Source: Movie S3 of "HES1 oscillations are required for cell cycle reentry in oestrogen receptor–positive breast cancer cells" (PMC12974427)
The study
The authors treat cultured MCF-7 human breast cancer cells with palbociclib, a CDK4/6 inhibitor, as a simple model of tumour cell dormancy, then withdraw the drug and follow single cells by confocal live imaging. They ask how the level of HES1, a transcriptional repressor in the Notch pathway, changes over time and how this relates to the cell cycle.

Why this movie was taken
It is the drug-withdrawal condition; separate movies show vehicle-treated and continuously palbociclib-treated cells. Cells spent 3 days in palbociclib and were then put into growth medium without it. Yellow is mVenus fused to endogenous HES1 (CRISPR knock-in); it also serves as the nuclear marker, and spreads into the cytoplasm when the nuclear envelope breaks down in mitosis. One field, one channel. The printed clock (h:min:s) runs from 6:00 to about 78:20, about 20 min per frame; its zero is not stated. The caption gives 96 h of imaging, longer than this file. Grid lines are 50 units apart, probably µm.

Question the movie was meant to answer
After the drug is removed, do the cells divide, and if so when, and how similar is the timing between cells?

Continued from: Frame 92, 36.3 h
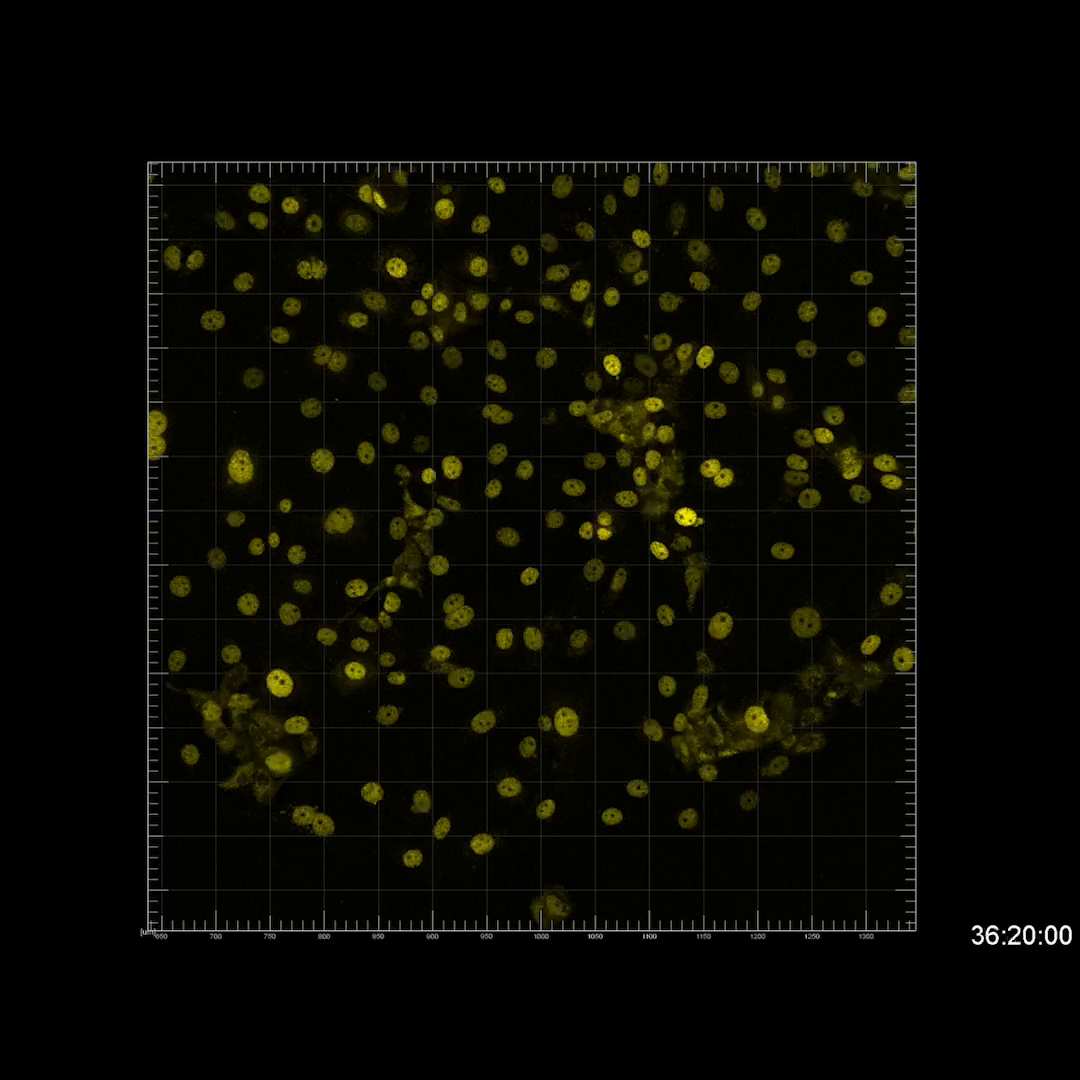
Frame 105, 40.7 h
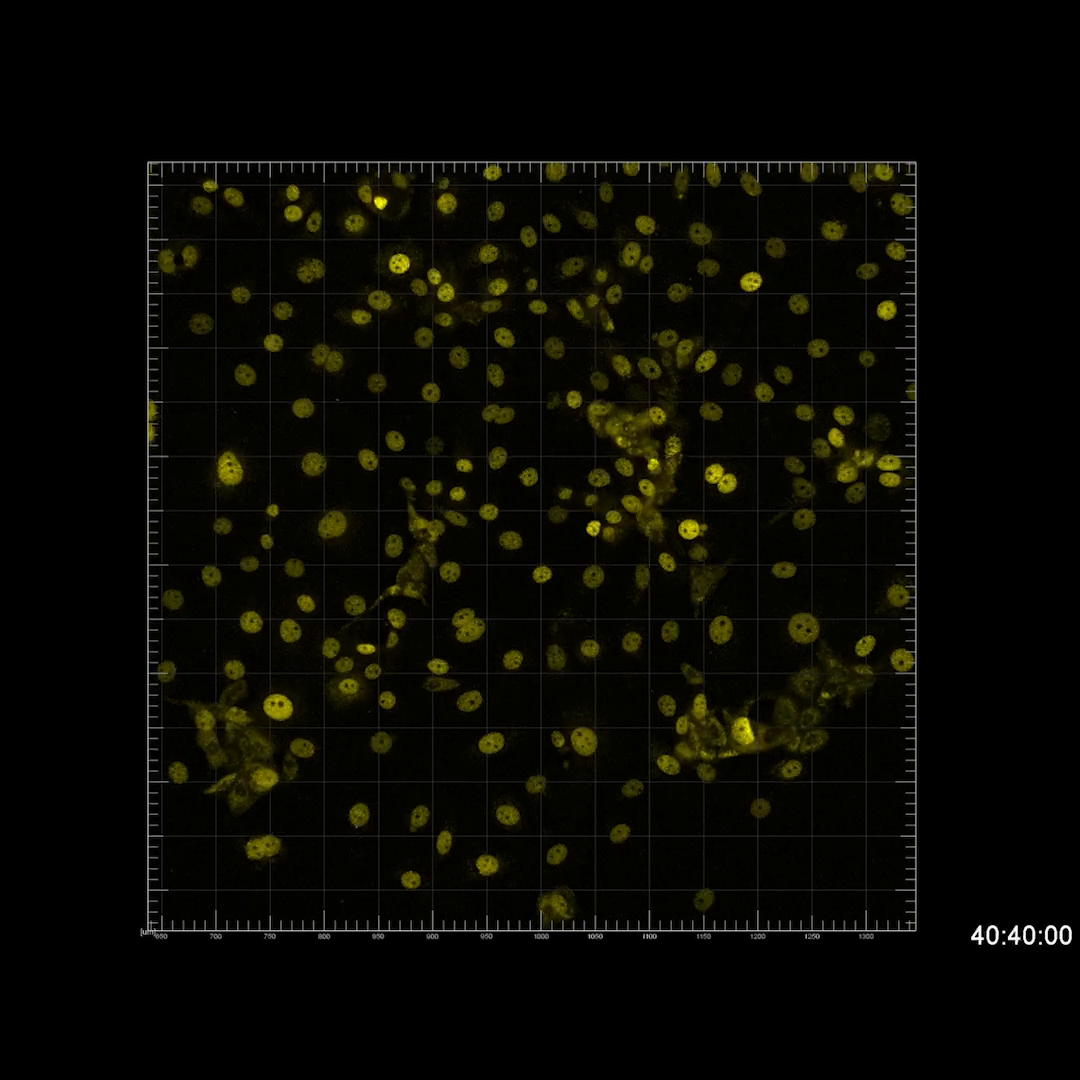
Division picks up again after the lull, and these are second divisions. Beside the left wispy cluster a large round nucleus gives way at 39:00 to HES1 spread through a tall cell body, and two small nuclei re-form by 40:00-40:20. Two more cells, one toward the crowded centre and one above it, spread HES1 at 39:20 and have daughters by 40:40. Followed back, the nuclei of the first two had re-formed at about 17:00-17:40 after divisions of the release wave, and the third probably arose at that time too. Their cycles therefore took about 22-24 h, so cells that resume dividing can go straight on to another round. The first of them had filled with HES1 from about 30:00 and was still bright at 38:20, so high HES1 shortly beforehand does not bar mitosis.

HES1 keeps changing out of phase between interphase cells: a nucleus above the crowded centre fades from its earlier peak by 38:40, while one toward the upper right brightens by 38:40 and stays high. One large bright nucleus in the lower central area also declines after 37:00 without dividing, so large nuclei do not hold HES1 high throughout. It probably fluctuates there too, perhaps more slowly.

The oversized pale nucleus remains undivided.

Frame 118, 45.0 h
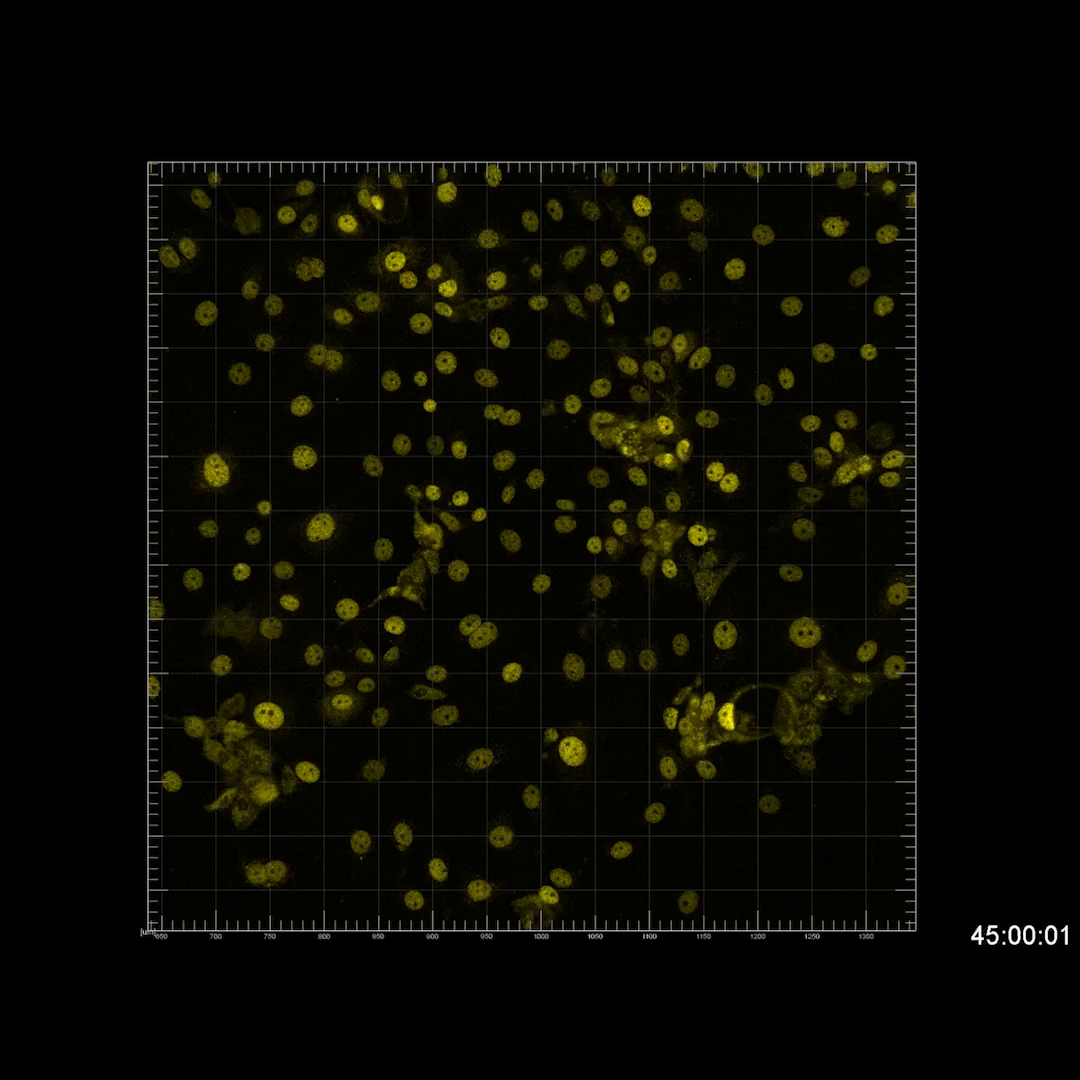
Cells keep dividing one at a time, at least four over these four hours. Beside the left wispy cluster, one spreads its HES1 by 41:20 and is splitting at about 42:00; its own nucleus had re-formed near 17:00, so this is a second division after about 24 h. Another, higher up, goes diffuse at 42:40 and leaves two small nuclei by 45:00, when a further cell at the left side is diffuse and probably separating and another is diffuse toward the upper left. This steady scatter fits a poorly synchronised second round.

The two sister nuclei that re-formed beside the wispy cluster at 40:00-40:20 show another strong HES1 pulse. One rises by 41:20, the other by 42:00; the second fades by 42:40, whereas the first lasts to about 43:40. Even sisters can therefore differ in timing. A large lower-central nucleus also brightens again by 43:40, undivided, supporting slower fluctuation in interphase.

In the lower-right cluster, a rounded space about 50 µm across grows, and a bright nucleus flattens into a crescent against it. A swelling vacuole is likely; cell engulfment is less certain without a visible inner cell.

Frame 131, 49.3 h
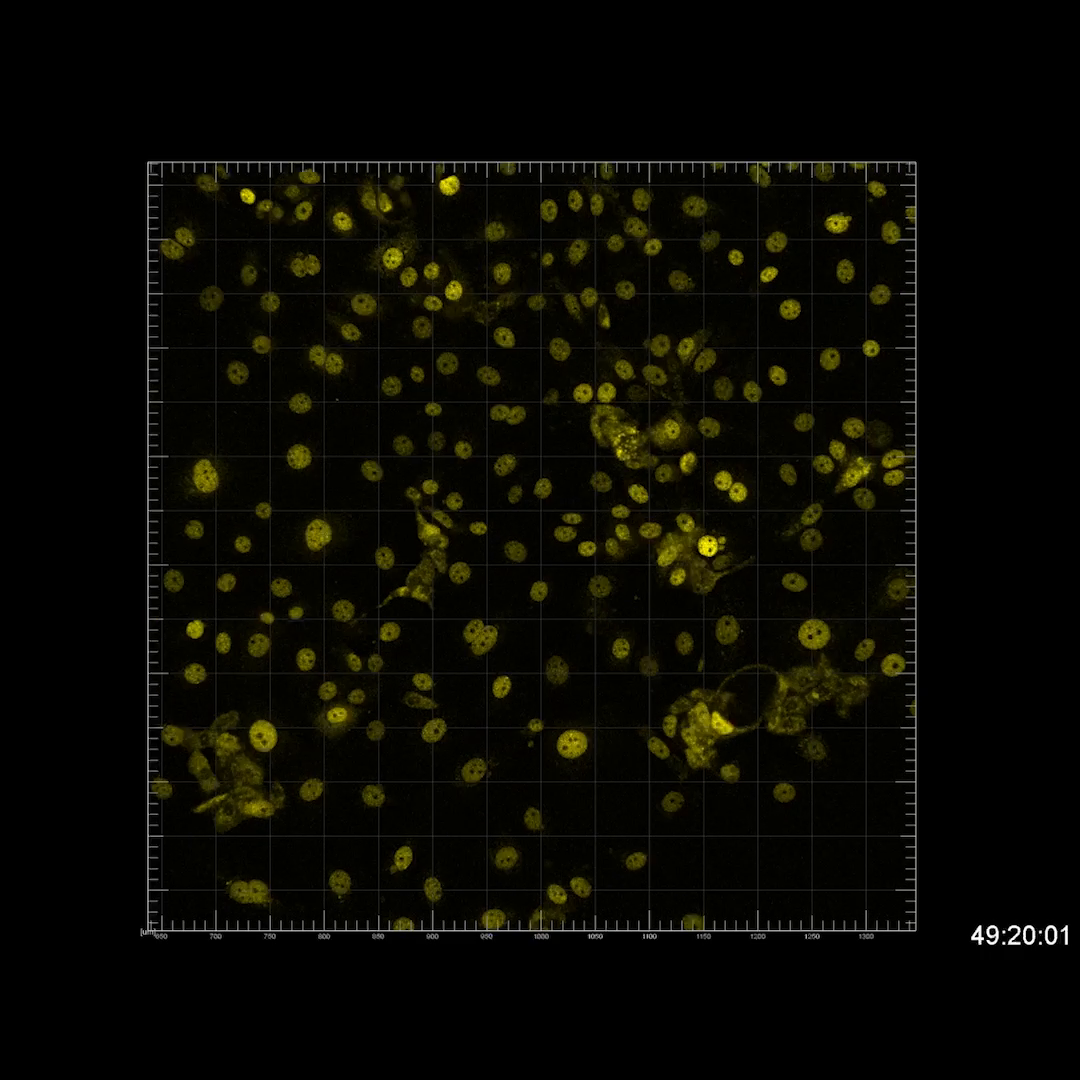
Division continues one cell at a time, and one family shows the HES1 pulse after mitosis clearly. At the left side, a cell with its HES1 spread through the cytoplasm at 45:00 has given two small nuclei by 45:40. Its own nucleus had re-formed at about 17:00, so this is its second division since release, about 29 h after the first. Both daughters brighten together, peak around 47:20-48:00 and are falling by 48:40, repeating the roughly two-hour delay of the earlier pair. One sister peaks much higher, so sisters can share timing but differ in amplitude, perhaps through unequal inheritance of regulators or noisy transcription. Its return to an ordinary nucleus argues against a dying, condensed cell.

A second cell beside them is diffuse at 47:20-48:00 and leaves two small, dim nuclei by 48:40, too early to judge a pulse. A third, toward the upper right, goes diffuse at 46:20 and has probably become the small pair there now. Second cycles that differ by several hours between families would steadily erode the synchrony set by the arrest.

Beside the persistent vacuole-like space, the crescent nucleus becomes smaller in view and dimmer, by compression, lower HES1 or a shift out of focus.

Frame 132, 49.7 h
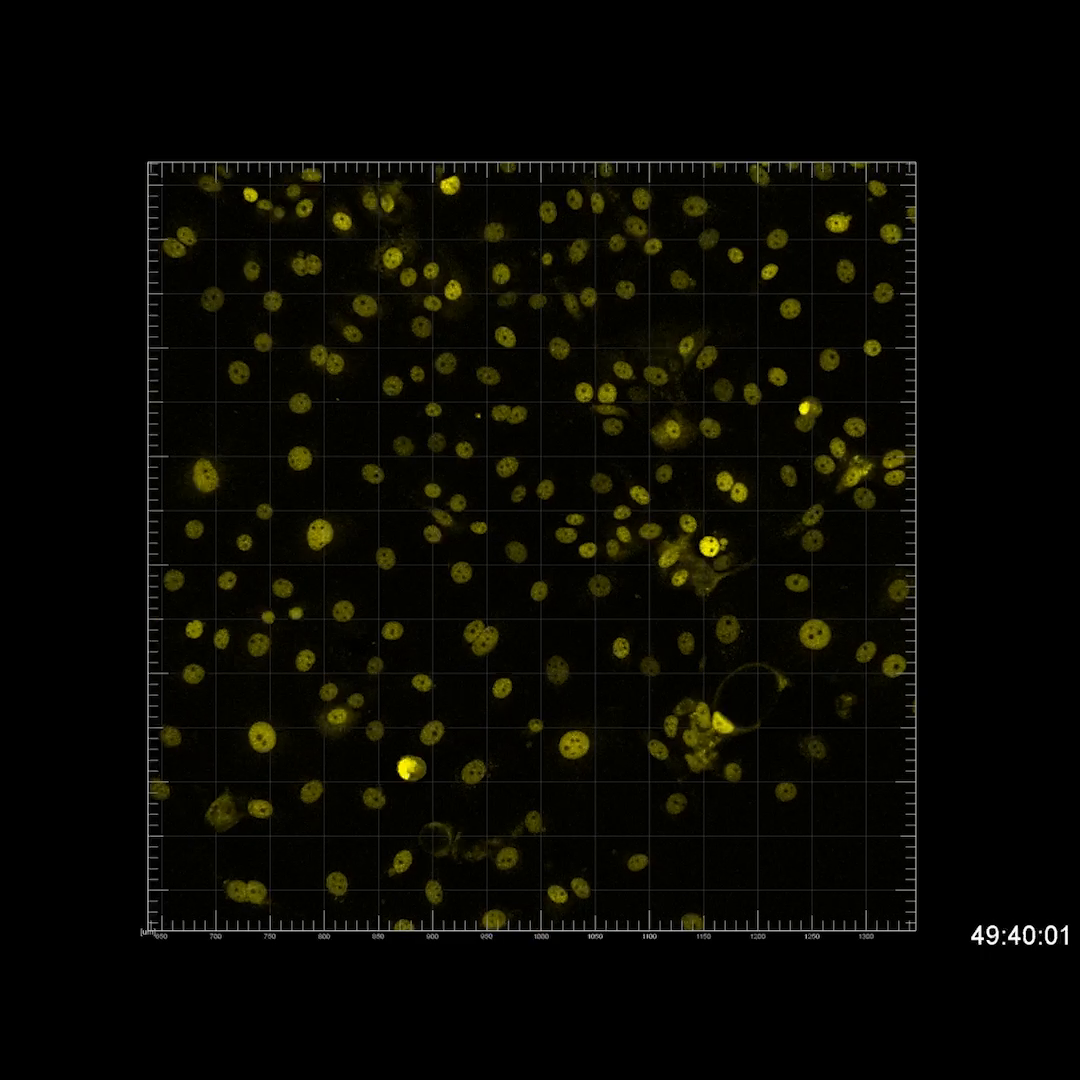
Loosely attached material leaves the culture within one 20-minute interval, while the living epithelial layer stays put. Most of the wispy clusters vanish together: at the lower left, left of the crowded centre, above it, and beside the vacuole-like space. Nuclei around them keep their positions and HES1 levels. Death in several separate places would hardly be so synchronous, so a medium change or other disturbance probably washed off debris and weakly adherent cells. This strengthens the debris-or-overlying-cell reading, although a few elongated single nuclei go too, so some of what was lost may have been whole cells.

Two rounded bodies with an intense cap on one side appear without precursors, one in the lower field and one over a nucleus toward the upper right. They are probably displaced dying cells that have settled, not HES1 pulses or mitoses.

The vacuole-like rim and its crescent nucleus survive. I see no clear new division.

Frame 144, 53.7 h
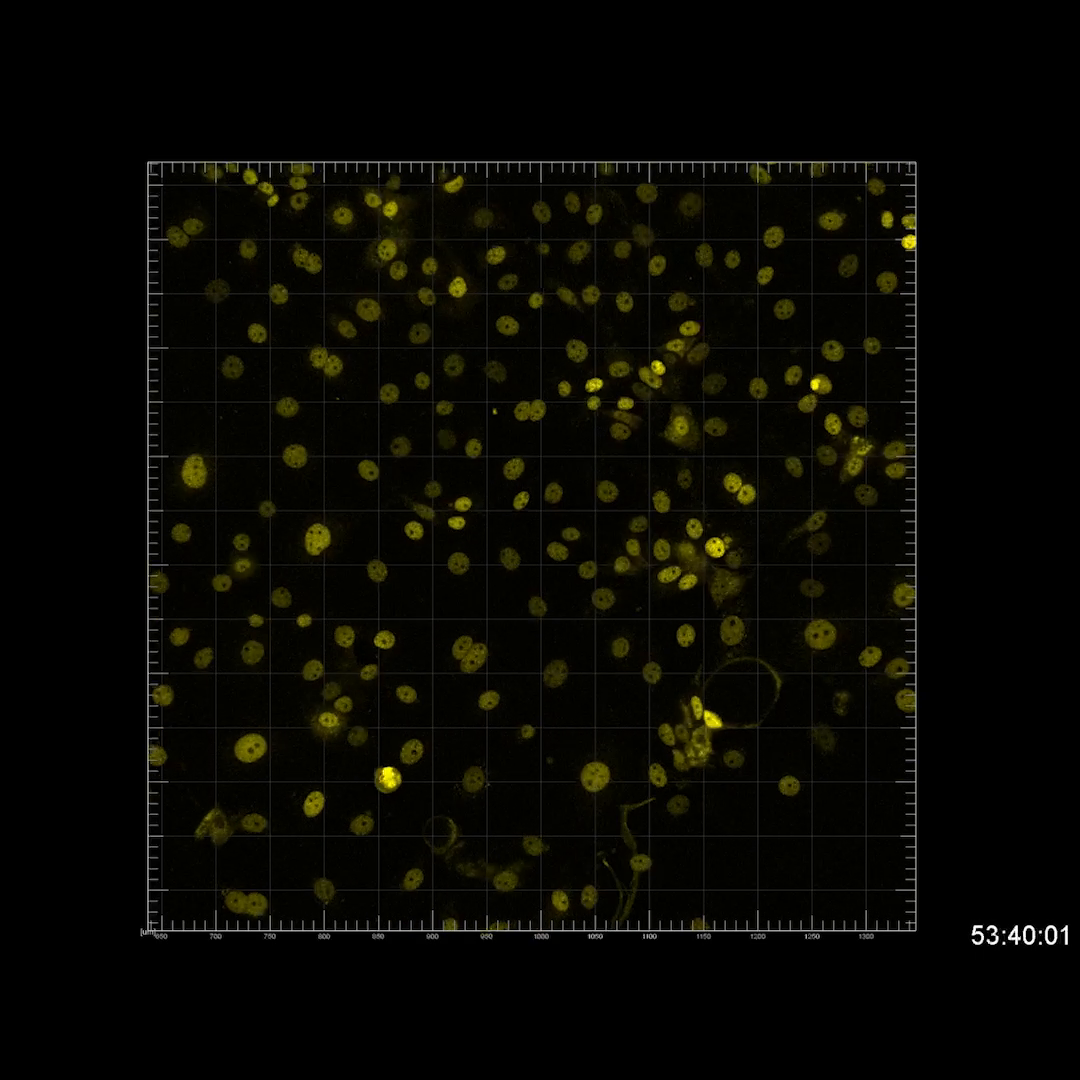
Desynchronised division continues, and new daughters again show the delayed HES1 pulse. Above the crowded centre, at least one cell spreads its HES1 into a large dim body at 50:20-51:40; small nuclei lie there by 52:20, and several are bright by 53:00-53:40. Near the upper-right edge, another cell is diffuse at 51:00-51:40, leaves a small pair by 52:20 and shows bright daughters by 53:00. Because HES1 rises after the nuclei have re-formed, while the field overall dims slightly, new synthesis or stabilisation remains more likely than re-import alone.

HES1 also falls without division: the brightest round nucleus in the crowded centre dims relative to its neighbours between 52:20 and 53:40. The largest nuclei remain undivided.

The capped body in the lower field drifts while its intense cap breaks into lumps, supporting a dying cell. A long strand enters from the right and sweeps past stationary nuclei, probably drifting debris. The vacuole-like space persists.

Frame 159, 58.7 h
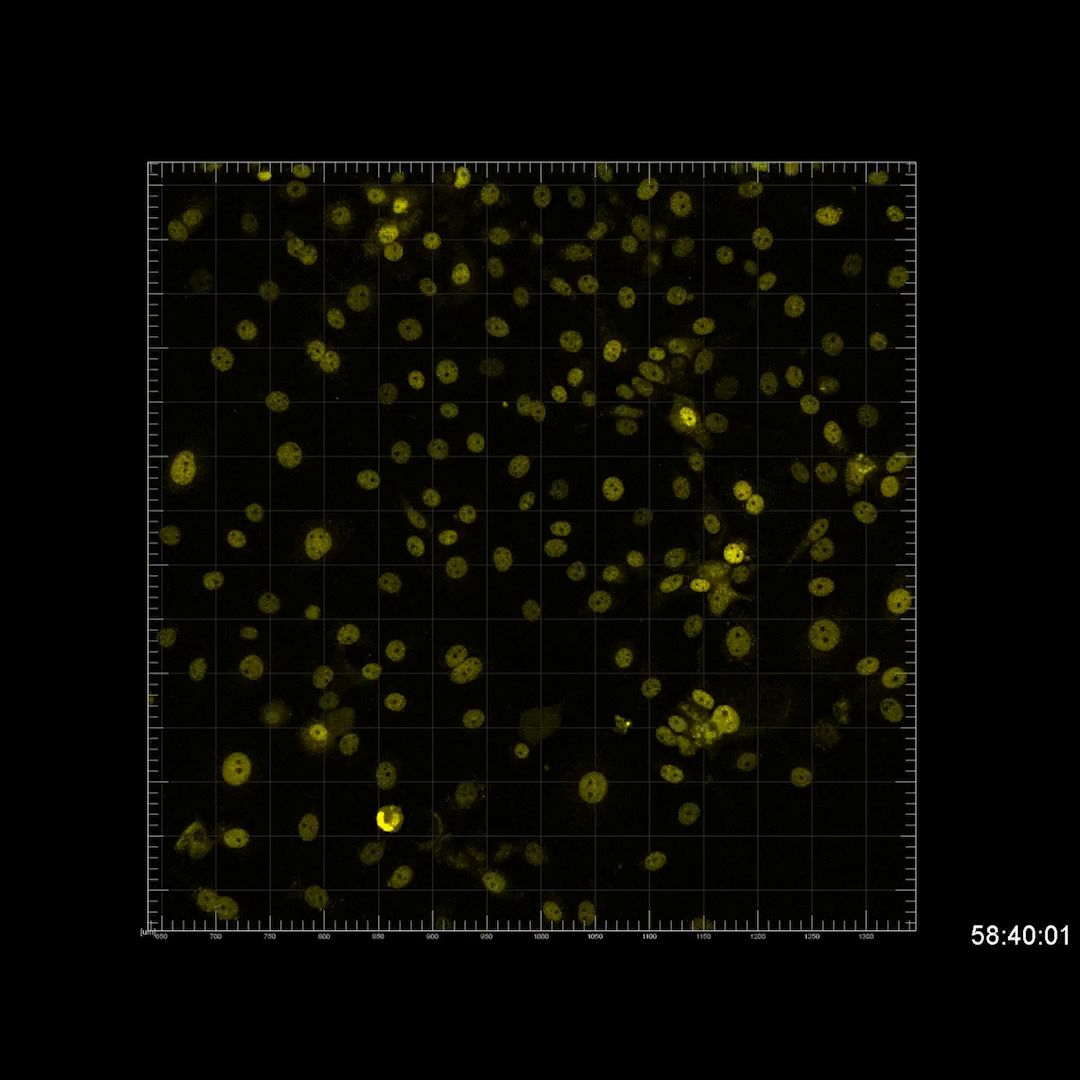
Cells keep dividing out of step while the last HES1 pulses end. In the lower central area, a fairly large, pale nucleus persists until 57:00. By 58:40 a broad, dim, angular cell lies there, with HES1 throughout its cytoplasm, so the nuclear envelope has probably broken down at mitotic entry; no daughters are visible yet. A similar diffuse body among the lower-left nuclei may be another. The bright small nuclei above the crowded centre fade by about 57:00, whereas the nucleus of a hazy cell just below them brightens by 58:40 without dividing.

The vacuole-like space collapses: its rim fades between 56:00 and 58:00 as the crescent nucleus widens into a large, round, dimmer one. Swelling had probably compressed that nucleus and concentrated its HES1, so its brightness was largely mechanical, not a pulse. The recovery favours a living cell, though whether the space burst or drained is unclear.

The upper-right body loses its cap by 58:00, supporting dying or detached material.

